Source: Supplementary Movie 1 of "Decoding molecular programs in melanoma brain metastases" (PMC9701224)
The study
The authors profile human melanoma brain metastases and cell lines derived from them, asking how the expression of two proteins, E-cadherin (Ecad) and NGFR, relates to tumour cell state and drug response.

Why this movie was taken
It follows living BMC1-M1 cells, a line derived from a patient's brain metastasis, carrying two reporters. Green (GFP) comes from an NGFR 3'-UTR/miRNA reporter, an indirect readout of NGFR mRNA stability. Red (RFP; it may look orange in the overlay) is driven by the Ecad promoter. The reporter cells also carry a constitutive iRFP label, which has no evident separate colour here. Fluorescence is overlaid on a grey transmitted-light image, in a single panel. Cells grow on a flat dish; no drug treatment is stated for this movie. The printed clock runs from 0d 0h 0m to 4d 0h 0m; the frame interval is not stated for this movie (probably about 3 h). The printed scale bar is 100 µm.

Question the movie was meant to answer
Does the reporter state of individual cells stay the same or change over several days in culture, and if it changes, how?

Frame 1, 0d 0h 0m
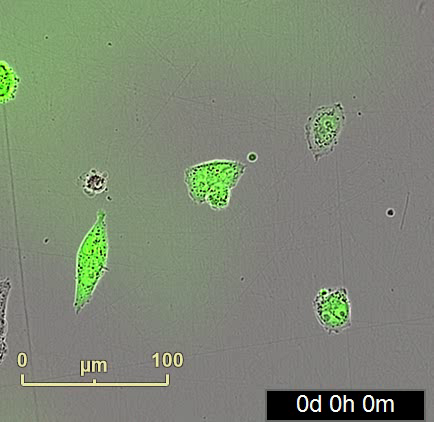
These melanoma cells can occupy different states without changing their genes. In other melanoma work, E-cadherin, an adhesion protein that couples neighbouring cells, goes with a more differentiated, melanocytic programme, whereas the neurotrophin receptor NGFR marks a neural-crest-like state often linked to drug tolerance. Here RFP reports Ecad promoter activity, while GFP carries the NGFR 3'-UTR, so it should rise when microRNAs repress that sequence less; neither measures the protein itself. Following individual cells for four days tests whether these states are fixed or can interconvert, and whether any change passes through a phase with both reporters on.

At the start, most cells are in a GFP-positive, RFP-undetectable state, consistent with a permissive setting for NGFR mRNA and little Ecad promoter output. They are not uniform: the spindle-shaped cell and the compact, probably two-cell group are strongly GFP-positive, the upper right cell is weak, and a cell at the left edge shows no clear signal; the hazy background makes faint GFP there uncertain. The cells are sparse and mostly without neighbours, so cadherin contacts have little chance to form. The spread cells are attached and granular, whereas a small, blebbed, reporter-negative body above the spindle cell is probably dying or dead.

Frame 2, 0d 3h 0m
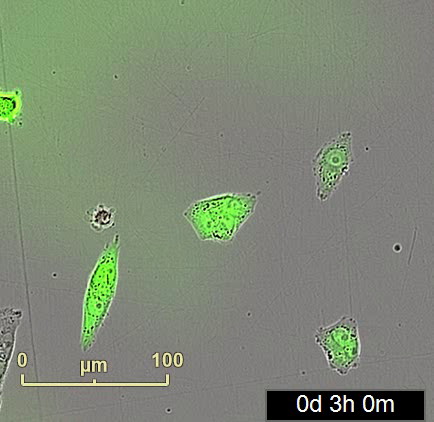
Over these three hours the cells mainly remodel their shape and adhesion, while the reporter states of the fully visible cells hold. The rounded lobe of the central group flattens into a shared angular outline, the lower right cell goes from compact to polygonal, and the spindle cell lengthens slightly. Actin-driven protrusion and new substrate adhesions probably power this spreading. The whole field shifts together, debris included, so most of the apparent travel is not migration.

GFP persists in the spindle cell and the group, stays weak in the upper right cell, and remains undetectable in the lower left edge cell. GFP is usually long-lived, so this steadiness could hide a recent change in NGFR 3'-UTR repression. The upper left edge cell draws in and partly rounds up. Its rim looks mixed because the bright halo of a thick, rounded cell adds to strong GFP there, while its interior shows GFP alone; this is not evidence of Ecad promoter activity. The blebbed body stays unspread and reporter-negative, which supports its being dead.

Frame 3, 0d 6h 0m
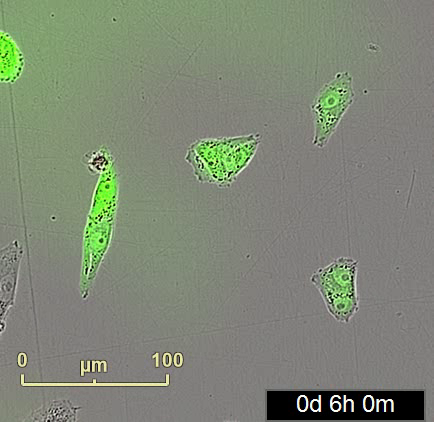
The GFP-positive cells keep spreading, and two apparent single cells now look like pairs. The spindle holds two nuclei with prominent nucleoli and a granule-lined border between them, and the lower right cell shows a similar arrangement. These are probably sister cells still touching after division, though a binucleate cell is possible. Neither mitotic rounding nor cleavage was seen, and two nucleolus-like spots were already visible in the spindle at 3 h, so my "spindle cell" is better called a probable pair. Its upper end has advanced about 20 µm against the substrate, past the stationary dead body, so this is true protrusion. The central group extends a thin, ruffled lamella, where GFP looks dim probably because there is little cytoplasm.

The upper left edge cell has flattened and spread again, strongly GFP-positive. Its mixed-signal rim went with the bright halo of the rounded shape, so no RFP is evident in any cell. The upper right cell's GFP, though still weak, is higher than at 3 h. The lower left cell remains reporter-undetectable, and field shift reveals a similar cell at the bottom, so the mixture of states persists.

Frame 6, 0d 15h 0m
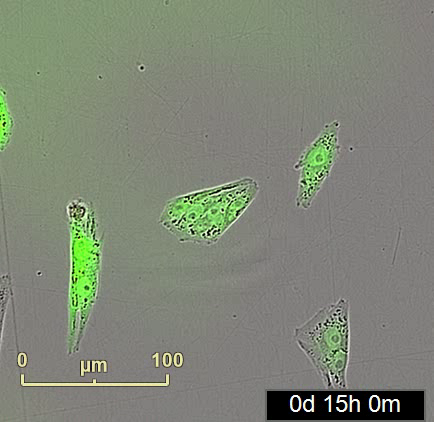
The GFP-positive cells continue to flatten and rearrange, but none visibly enters an RFP-positive state. The central group broadens by roughly 20 µm, pushing out at both ends, and as it thins about four nuclei become distinguishable, so my "probably two-cell group" likely held more cells than I counted. Its GFP looks paler, but the signal summed over the group does not fall, so spreading the same GFP through a thinner layer is enough and stronger repression of the NGFR 3'-UTR need not be invoked. The lower right pair, whose upper cell fans out a thin lamella, differs: its summed GFP falls by about a third, so thinning may not be the whole story there.

The spindle pair brightens instead. Mainly between 9 and 12 h, its nuclei draw about 10 µm closer while the lower tip stays anchored, and two tails lie side by side. The upper cell has probably pulled its body back by actomyosin contraction and slid along its partner, leaving thin cytoplasm beside the dead body. Crowding or overlap could account for the brighter GFP there. The lower left cell remains reporter-undetectable.

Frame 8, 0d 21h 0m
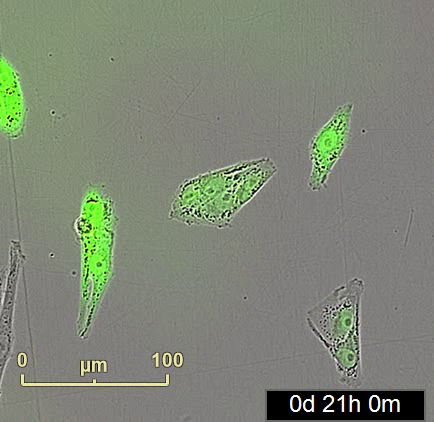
The reporter state is beginning to drift within the GFP-positive cells. The upper right cell brightens while keeping its size, and its summed GFP is now about three times that at the start, so its NGFR 3'-UTR is probably less repressed than before. The central group grows paler as it spreads by another tenth, but its summed GFP is still about what it was at the start, so thinning explains most of its paling so far and any waning of reporter output is small. Opposite trends in one frame argue against a global exposure change. No cell shows convincing RFP, and the lower left cell remains reporter-undetectable.

The spindle pair reverses its contraction: the upper nucleus advances about 15 µm into the thin cytoplasm ahead while the lower tip stays anchored and one tail loses GFP, probably as cytoplasm flows forward. The dead body, steady until 18 h, is then carried roughly 20 µm rearward, perhaps stuck to the upper cell's surface. In the lower right pair, the nuclei separate by about 8 µm, mostly by 18 h, when a bright border opens between them, favouring two cells over one binucleate cell.

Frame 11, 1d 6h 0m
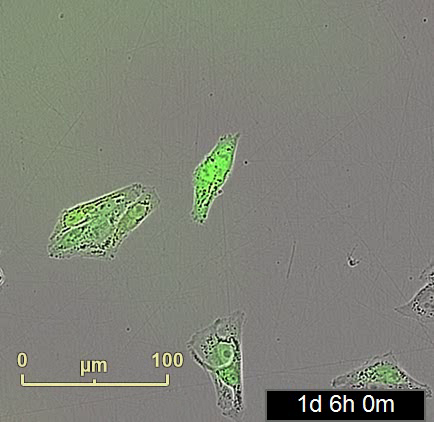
Some cells of the central group now appear to enter a mixed reporter state. Two of them, one at each end, have turned from GFP alone to combined GFP and RFP, while their neighbours stay GFP-only. The cell at the end nearer the spindle pair leads, with a faint hint of RFP by 24–27 h and a clear one now; the one at the far end is weaker. Ecad promoter activity is probably rising before the long-lived GFP is lost, so this fits a gradual transition through a dual-reporter phase. Cell contact may favour it, but neighbours in equal contact have not changed.

The upper right cell rounds up at 24 h, leaving faint retraction fibres, and is spread again by 27 h with two nuclei side by side. This is almost certainly mitosis, although cleavage was not seen. Pre-mitotic thickening does not explain its earlier brightening, because the two daughters together hold as much GFP as the mother did at 21 h.

The lower pair's nuclei nearly overlap at 27 h, then part again, ending about 5 µm closer than at 21 h. A large stage shift has removed the spindle pair, so its absence is not death or migration.

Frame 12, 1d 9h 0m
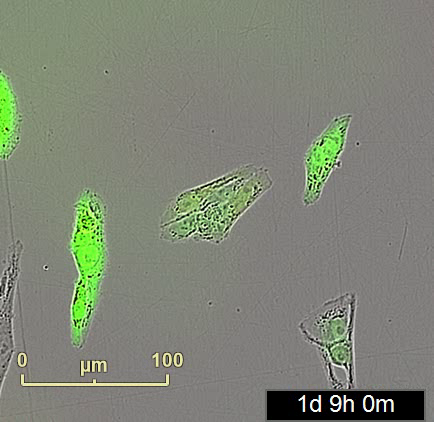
The two end cells of the central group are probably moving further through the dual-reporter phase. Their balance shifts toward RFP as GFP fades, while the cells between them stay GFP-dominant but paler. The group's overall spread is unchanged while its summed GFP drops by about a tenth, so further thinning does not readily explain the fading. More repression of the NGFR 3'-UTR, with older GFP decaying or being diluted, could. The upper right pair holds its GFP despite another large stage shift, which argues against a general loss of illumination. The lower pair pales as its cells flatten apart again. The relative shift toward RFP is firmer evidence than the lost brightness.

The spindle pair is back in view, elongated and strongly GFP-positive, confirming that it had only left the field. Its lower end now carries a compact, bright body, but it shows no convincing RFP, so neighbouring groups are following different courses. Two nuclei remain visible in the upper right pair, although the border between its proposed daughters is not clear.

The lower pair's two tails now enclose a bare gap, probably as thin cytoplasm between them retracts, while their cell bodies stay in contact.

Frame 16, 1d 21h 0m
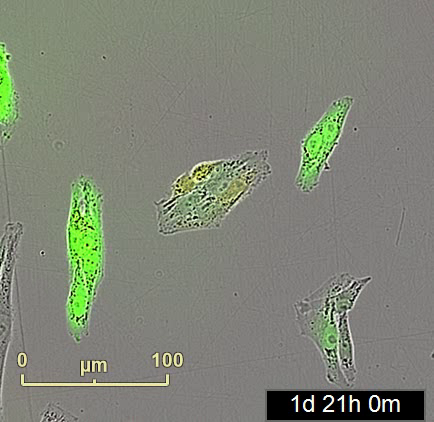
The two end cells of the central group keep shifting toward RFP while their neighbours stay pale and GFP-dominant, so Ecad promoter activity is probably continuing to rise in selected cells. Between 18 and 21 h one of them draws in from the group's edge and becomes compact, granular and two-lobed. This may be contraction or division, and the extra thickness could exaggerate its brightness.

In the lower pair, one cell almost certainly divides: two rounded, touching bodies at 18 h become two flattened, separate cells by 21 h, beside the unchanged partner. Both daughters have weak GFP and no evident RFP, so division has not brought an immediate switch.

The spindle pair has become a group of at least three cells: three nucleated bodies are distinct at 12 h where only two nuclei showed before it left the field, so one cell probably divided unseen. The group bends at 12 h, then straightens by 18 h as its cells slide side by side, still strongly GFP-positive. A granular body in its upper cell becomes less distinct, possibly the dead body being engulfed; its mixed-signal rim is not convincing RFP. Two nuclei stay clear in the upper right pair, supporting the earlier mitosis.

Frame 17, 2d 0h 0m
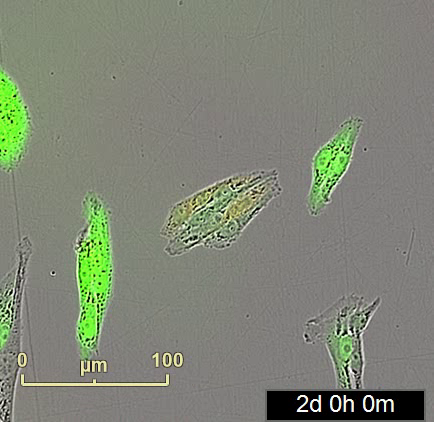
The compact RFP-positive cell of the central group flattens back into the cluster, forming a thin strip about 70 µm long along its edge. Its signal pales as it spreads, so thickness probably did exaggerate the earlier brightness. Two nuclei now lie along the strip where one large nucleus was seen at 1d 18h, so the two-lobed body was probably a division that passed on the mixed reporter state, although no clear border divides the strip. Its RFP and that of the opposite end cell persist through the reshaping, while the cells between remain GFP-only. The group's outline hardly changes, so this is mostly rearrangement within it, making more separate nuclei visible.

In the spindle group, the granular body now sits at the upper cell's edge as a refractile, reporter-negative clump, so my suggestion of engulfment looks wrong. In the upper right pair, one nucleus slides about 8 µm until the two lie side by side, with both tips anchored and GFP strong. Stage shift reveals a weakly GFP-positive cell beside the reporter-undetectable one at lower left: neighbours again differ.

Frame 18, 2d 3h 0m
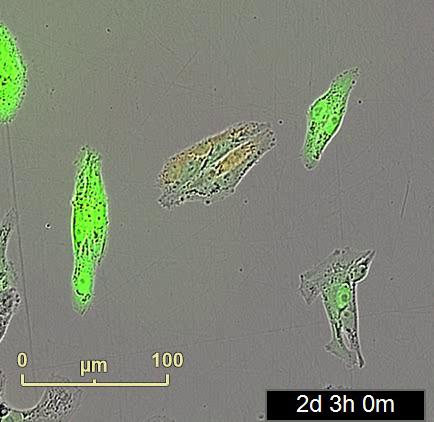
The mixed reporter state of the central group tips toward RFP: in parts of its positive cells RFP now exceeds GFP for the first time. The strip along its edge shows two separate RFP-positive patches, each with its own nucleus, which supports two daughters sharing that state. The opposite RFP-positive cell also persists. The GFP-only cells between them look paler and their nuclei less distinct, but three hours is short for GFP loss, so focus or thinning could explain it.

In the spindle group, the refractile clump is no longer distinct: GFP-positive cytoplasm now fills the broadened flank where it sat. It may have detached, been covered or been taken up, so my rejection of engulfment was too firm. A short tail separates from one side, probably as overlapping cells slide apart, without visible RFP gain.

The reporter-undetectable cell at lower left withdraws its upper tip by about 14 µm against the substrate, so lacking both signals does not mean it is inactive. The lower group, now fully in view, remains weakly GFP-positive, again without an evident switch after division.

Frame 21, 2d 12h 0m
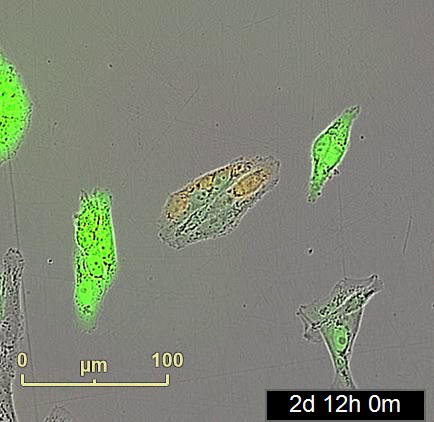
The spindle group contracts, while the RFP-positive cells next door keep gaining signal. Its long-anchored lower tip holds until 9 h, then pulls back about 13 µm by 12 h, while the upper end withdraws only about 5 µm. The group shortens and thickens, and its side tail is drawn back alongside the other cells. Loss of lower-tip adhesion under actomyosin tension probably explains this. GFP stays strong without clear RFP in its three or more cells, so reshaping alone does not switch the state.

In the central group, the RFP-positive patches become more compact, stronger and more distinct at both ends and along the strip, while their remaining GFP fades, suggesting continued Ecad promoter activity. The cells between remain pale and GFP-only, with nuclei sharp again, which favours focus as the cause of their earlier blurring.

In the lower group, one small, compact cell elongates across its neighbours while GFP stays weak. The reporter-undetectable cell at lower left withdraws its tip by 6 h, then re-extends it as a broad lamella.

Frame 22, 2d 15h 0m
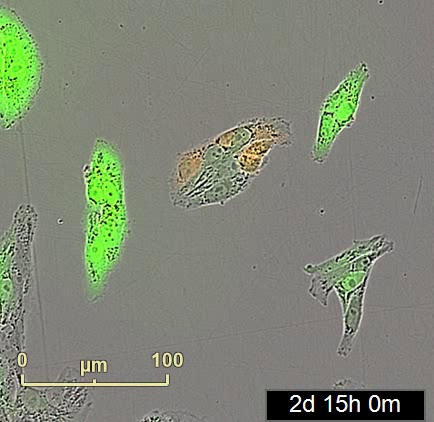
A dual-reporter cell of the central group has probably divided. The single oval RFP-positive body at its far end is replaced by two compact, touching bodies, both mixed RFP and GFP. If they are daughters, they inherited the state, although neither rounding nor cleavage was seen, and a folded single cell is possible. Their extra thickness could explain the stronger signal. RFP also extends into thin lamellae at both ends of the group, while the cells between remain GFP-dominant.

The spindle group reverses its contraction, re-extending about 6 µm at each end with strong GFP, so adhesion is probably re-established. The refractile clump is distinct again on its outer flank, making engulfment unlikely; it may simply be stuck to the surface.

In the lower group, the brightest GFP-positive nucleus moves about 12 µm up into the cluster, leaving a paler, narrow partner trailing. A clear border now divides the upper right pair, supporting two cells.

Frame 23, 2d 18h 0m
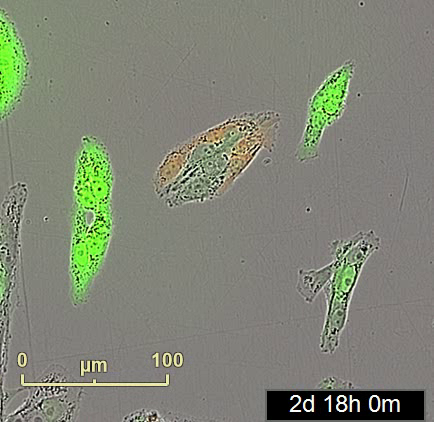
The proposed dual-reporter daughters in the central group have flattened together, keeping their mixed state. Their two compact bodies spread into a band along the group's flank, paling slightly, so their earlier brightness was probably partly thickness. RFP now reaches farther along that edge, but this looks like spreading of positive cells rather than a new conversion: the cells between remain GFP-dominant.

In the spindle group, a bare gap about 8 µm long opens between strongly GFP-positive cells, probably as tension outweighs local adhesion, although both ends stay spread. The refractile clump has left the flank; its fate is unclear, so being stuck to the surface is still unproven.

The lower group draws in its side lamella to a narrow arm while its other cells line up in a column, still GFP-positive. The reporter-undetectable cell at lower left advances its tip about 14 µm against the substrate. Movement thus continues in every reporter state without a visible switch.

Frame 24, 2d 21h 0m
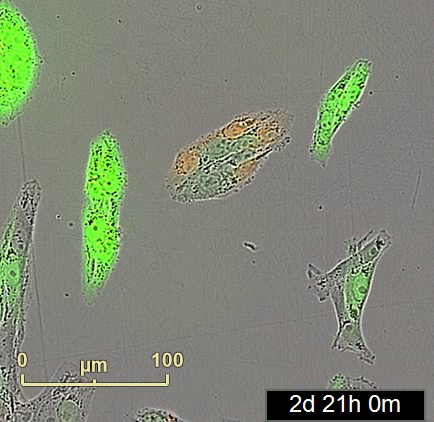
The two proposed RFP-positive sisters of the central group part company. Side by side about 8 µm apart at 18 h, their bodies now lie nearly 30 µm apart, one at the far end and one as a weaker patch on the opposite flank. That patch is therefore probably a relocated daughter and not a new conversion. RFP now concentrates in rounded, nucleus-like regions in four places, sharpening the distinction from the GFP-dominant cells between them, but local thickening could contribute, so it is not clear evidence of stronger Ecad promoter activity.

The spindle group closes the gap that had opened between its cells, mostly by moving one cell body forward. The lower cell's nucleus travels about 13 µm toward the upper cells, while the lower tip stays put and the upper end advances only about 3 µm. Actomyosin probably pulls the nucleus and cytoplasm forward inside an anchored outline, leaving the thinner trailing cytoplasm split by a narrow slit. The gap was therefore transient and not the start of separation. GFP stays strong without convincing RFP.

The lower group broadens its side arm again and sends its lowest cell's foot about 20 µm sideways, with GFP still weak. At lower left, the reporter-undetectable cell's tip now holds still, with its GFP-positive neighbour better exposed by stage shift.

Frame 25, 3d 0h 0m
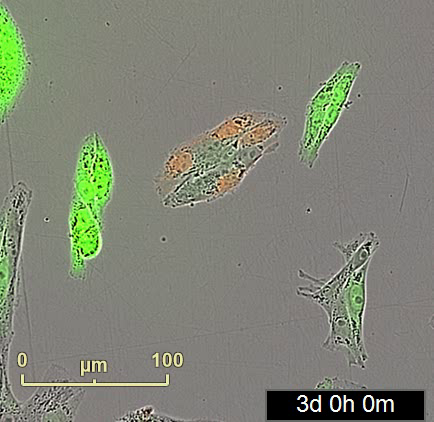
The spindle group contracts again, this time from its lower end. Its lower tip pulls back about 19 µm against the substrate while the upper end holds. One lower cell ends in a blunt, bright-edged lobe, so it has probably lost its rear adhesion and thickened under actomyosin tension; early mitotic rounding is possible. Clear borders now separate its cells, and GFP stays strong without convincing RFP.

In the central group, the weaker RFP patches strengthen: the second body at the far end approaches its neighbour's signal across a distinct border, and the one on the opposite flank becomes compact after shifting about 10 µm. The flank cell shows little thickening, so continued Ecad promoter activity is more plausible than I allowed last time, although local thickness still matters. The cells between stay pale, without RFP.

The upper right pair has become a larger group. As it spreads and pales, four nuclei are distinct where two were evident in the pair at 2d 12h, so both cells have probably divided, unseen; the daughters remain GFP-positive.

The lower group's side arm shrinks to finger-like processes, probably by retraction between adhesions. Its central cell keeps clearer GFP than its neighbours, so fading GFP need not bring visible RFP.

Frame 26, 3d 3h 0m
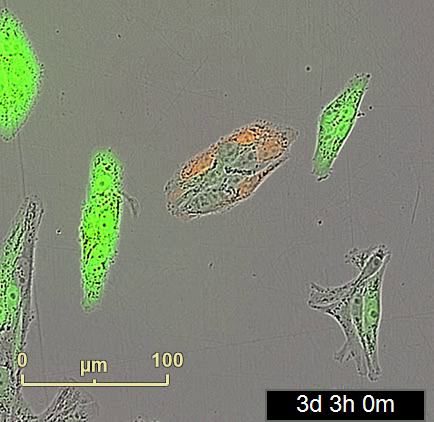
The spindle group reverses its contraction by spreading its lower end again. The blunt lobe flattens and the lower tip advances about 14 µm against the substrate while the upper end nearly holds, so rebuilt adhesions and actin-driven protrusion are the likely cause. Three nuclei now line up in a column, and the lobe's return to a spread shape without evident division weakens my suggestion of early mitotic rounding. A thin, GFP-negative strand appears on its flank, perhaps a retracting process or attached debris. GFP stays strong without convincing RFP.

In the central group, the RFP-positive cells persist while rearranging: the near-end body and the one on the opposite flank each slide roughly 7–8 µm toward the far end, the latter narrowing along the edge. The paler cells between them show no RFP, so the mixture of states survives this close contact.

The lower group's side fingers merge into a lamella, and one nucleus moves about 20 µm up beside the GFP-clearer cell, again without visible RFP.

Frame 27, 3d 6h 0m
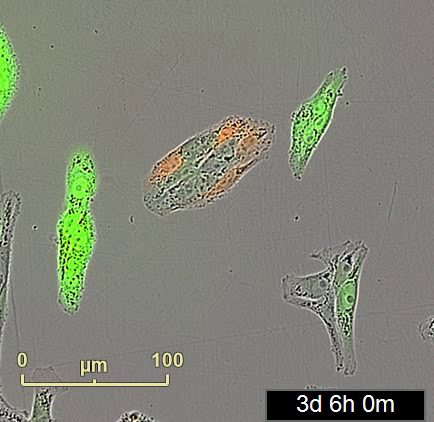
The spindle group pulls in at the waist while its ends stay anchored. The upper end holds and the lower tip advances only about 5 µm, but the upper cell's nucleus slides about 6 µm downward and the cells below bunch up, leaving a narrow neck between them. Actomyosin is probably drawing the lower cell bodies together while they stay attached to the upper cell. GFP remains strong without convincing RFP. The flank strand is gone and a similar small fragment lies free nearby, so it was more likely debris than a retracting process.

In the central group, the near-end RFP-positive cell slides back about 6 µm, reversing its earlier move, and the opposite-flank cell stretches along the edge. The far-end pair stays put, and the cells between show no RFP, so repositioning again brings no visible conversion.

In the lower group, one nucleus appears to move about 13 µm into the side lamella, suggesting its cell body follows that protrusion. Only its neighbour keeps clear GFP.

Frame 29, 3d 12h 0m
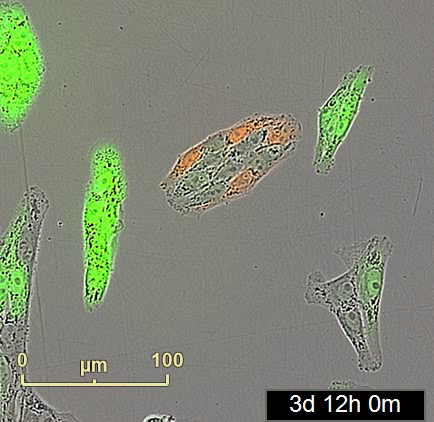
The spindle group nearly splits at its neck, then reseals. By 9 h its upper nucleus moves up about 5 µm and the neck deepens; by 12 h it has partly returned and GFP-rich cytoplasm overlaps along the former waist. The upper cell was probably pulling against its neighbours before they slid alongside it, so this was no lasting separation. GFP stays strong without convincing RFP.

In the central group, the two far-end RFP-positive cells move apart, from roughly 16 to 25 µm between nuclei, and both keep their state. The opposite-flank cell rounds from a strip into a compact, nucleated body, so its sharper RFP may be partly thickness. Several pale, RFP-negative nuclei are now distinct between them, suggesting more cells than I counted early on, possibly from unseen divisions.

In the lower group, the nucleus that sat at the upper tip has left it by 9 h and one now occupies the side cell's tail, without visible RFP, so cells have probably changed places, though which moved where is not resolved. At the left edge, stage shift exposes GFP-positive cells touching the reporter-undetectable one, so contact alone does not equalise states.

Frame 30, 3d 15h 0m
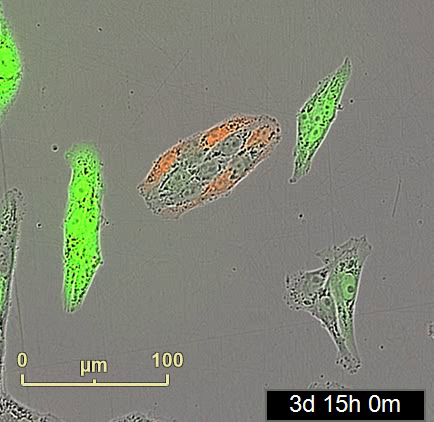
The spindle group relaxes its neck fully, so the near-split was transient. Both ends hold while the upper two nuclei move about 5 µm toward the cells below and the lower flank bulges by roughly 6 µm. The upper cell's body has probably been drawn back down between anchored ends, packing cytoplasm into the lower group. GFP stays strong without convincing RFP.

In the central group, the outline and the RFP-positive cells persist. The opposite-flank cell loses its compact edges without losing RFP, while one far-end cell lengthens along the flank. The cells between remain pale, without clear RFP, so no new conversion is evident.

The upper right group elongates by about 14 µm, both blunt ends becoming pointed. Its four nuclei share GFP that is paler than on the second day, probably because similar GFP is spread over more and flatter cells.

In the lower group, the side cell's body fills its tail as its nucleus moves about 8 µm outward, and the lower nucleus moves about 12 µm up behind it, both without visible RFP.

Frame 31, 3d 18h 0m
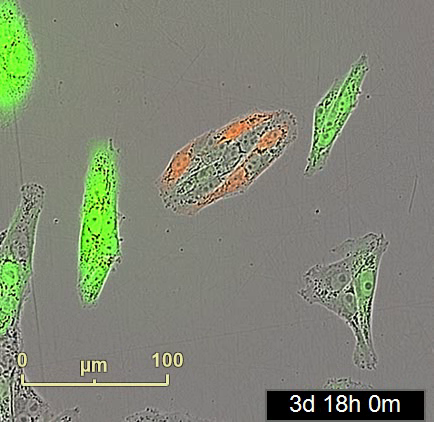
The spindle group repacks its cells within anchored ends. Both tips hold against the substrate, but at least four nuclei now stand out, some side by side, so my count of three was probably low; sharper focus or flattening could have exposed them. GFP stays strong. Mixed-signal flecks cluster around granules instead of filling the cytoplasm as RFP does next door, so they are not convincing Ecad promoter activity.

In the central group, one far-end RFP-positive body draws about 7 µm inward, leaving a paler lamella, and the near-end nucleus slides about 6 µm toward its own tip. The RFP-negative cells between them remain so.

In the upper right group, a clear border and notch set off a side cell with its own tip, in line with the several nuclei seen there. The lower group's side nucleus returns about 7 µm inward while its lamella holds.

Stage shift exposes more strongly GFP-positive cells against the reporter-undetectable one. Faint GFP along its margins may be their processes.

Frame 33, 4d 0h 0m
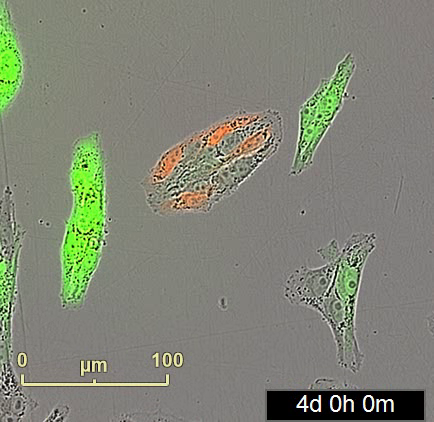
The RFP-positive cell on the central group's opposite flank changes place and keeps its state. It is a thin strip until 21 h, then its body moves about 25 µm to the near end by 24 h and becomes compact. RFP-negative cells now line the flank it left, so this is probably neighbour exchange, not loss of Ecad promoter activity there plus a new conversion. The other three RFP-positive cells persist at high signal.

In the spindle group, both ends nearly hold as the column bends, with strong GFP. The reporter-undetectable left cell withdraws its tip about 25 µm, then re-extends it almost as far as a narrow point.

Over four days, some initially GFP-positive cells gained RFP while others did not, and I saw no clear reversal, so state is neither fixed nor uniformly changing. The four RFP-positive cells can be followed back, through two probable divisions, to the two that gained RFP by 1d 6h. GFP is no longer detectable in them, but the overlay cannot establish how much remains beneath strong RFP.

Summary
These melanoma cells keep remodelling their shape and contacts while their reporter states follow different courses. At 0d 0h most are GFP-positive, consistent with weak repression of the NGFR 3'-UTR, and none shows convincing RFP, so Ecad promoter output is low or absent. The central group pales through 0d 21h, but its summed GFP holds, so this early paling is mainly spreading. By 1d 6h two of its cells combine GFP and RFP, and summed GFP then declines. RFP exceeds GFP in places from 2d 3h, and four cells are strongly RFP-positive from 3d 0h to 4d 0h, beside pale RFP-negative neighbours. RFP is probably rising while older, long-lived GFP decays or is diluted by growth.

The spindle group stays strongly GFP-positive as it repeatedly contracts and re-extends. The upper right cell brightens, divides around 1d 0h, and forms a four-nucleus, GFP-positive group by 3d 0h. The lower group loses about half its summed GFP by 1d 3h, then partly recovers, mostly in one cell, without visible RFP; one of its cells almost certainly divides by 1d 21h.

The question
The movie answers the question partly. Reporter state can change in culture, but not in every cell. The central group goes from GFP-only (0d 0h) through a mixed phase (1d 6h) to RFP-dominant cells (2d 12h, 3d 3h, 4d 0h), so a gradual transition is better supported than an abrupt switch. The late RFP-positive cells trace to the two early ones, so their number grows by probable division; I saw no later conversion. Spindle cells keep strong GFP throughout, and I saw no clear RFP-to-GFP reversal. Divisions and rearrangement obscure some lineages, the overlay cannot show how much GFP remains beneath RFP, and thickness affects brightness. Reporter changes also do not establish changes in NGFR or Ecad protein, or how common switching is.

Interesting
First, central neighbours lose most GFP without visible RFP, while in the study's companion movie (Supplementary Movie 2) a pair without visible GFP gains RFP. Losing NGFR 3'-UTR output and gaining Ecad promoter activity may be separable steps, and a visible dual-reporter phase is not obligatory. In A375 cells with a different reporter pair, double-negative cells also gave rise to all other states (PMC8835814). I am moderately sure of the fading, less of its cause. Separate-channel imaging normalised to iRFP, with NGFR and Ecad staining, would test this.

Second, RFP-positive cells pass their state to probable daughters (by 2d 0h and at 2d 15h), which keep it after moving apart by nearly 30 µm (2d 21h), and one later moves about 25 µm (4d 0h). State may follow lineage more than position. Confidence is moderate, as cleavage was not seen directly; nuclear-labelled lineage tracking at short intervals could test it.

Third, the initially weak upper right cell triples its summed GFP by 0d 21h with little change in area, before it divides, suggesting NGFR 3'-UTR repression can also relax. Thickness does not readily explain this, but illumination could contribute. In a related construct GFP is driven by a CMV promoter (PMC8835814), so promoter output is an alternative. A control reporter lacking the NGFR 3'-UTR would separate these.

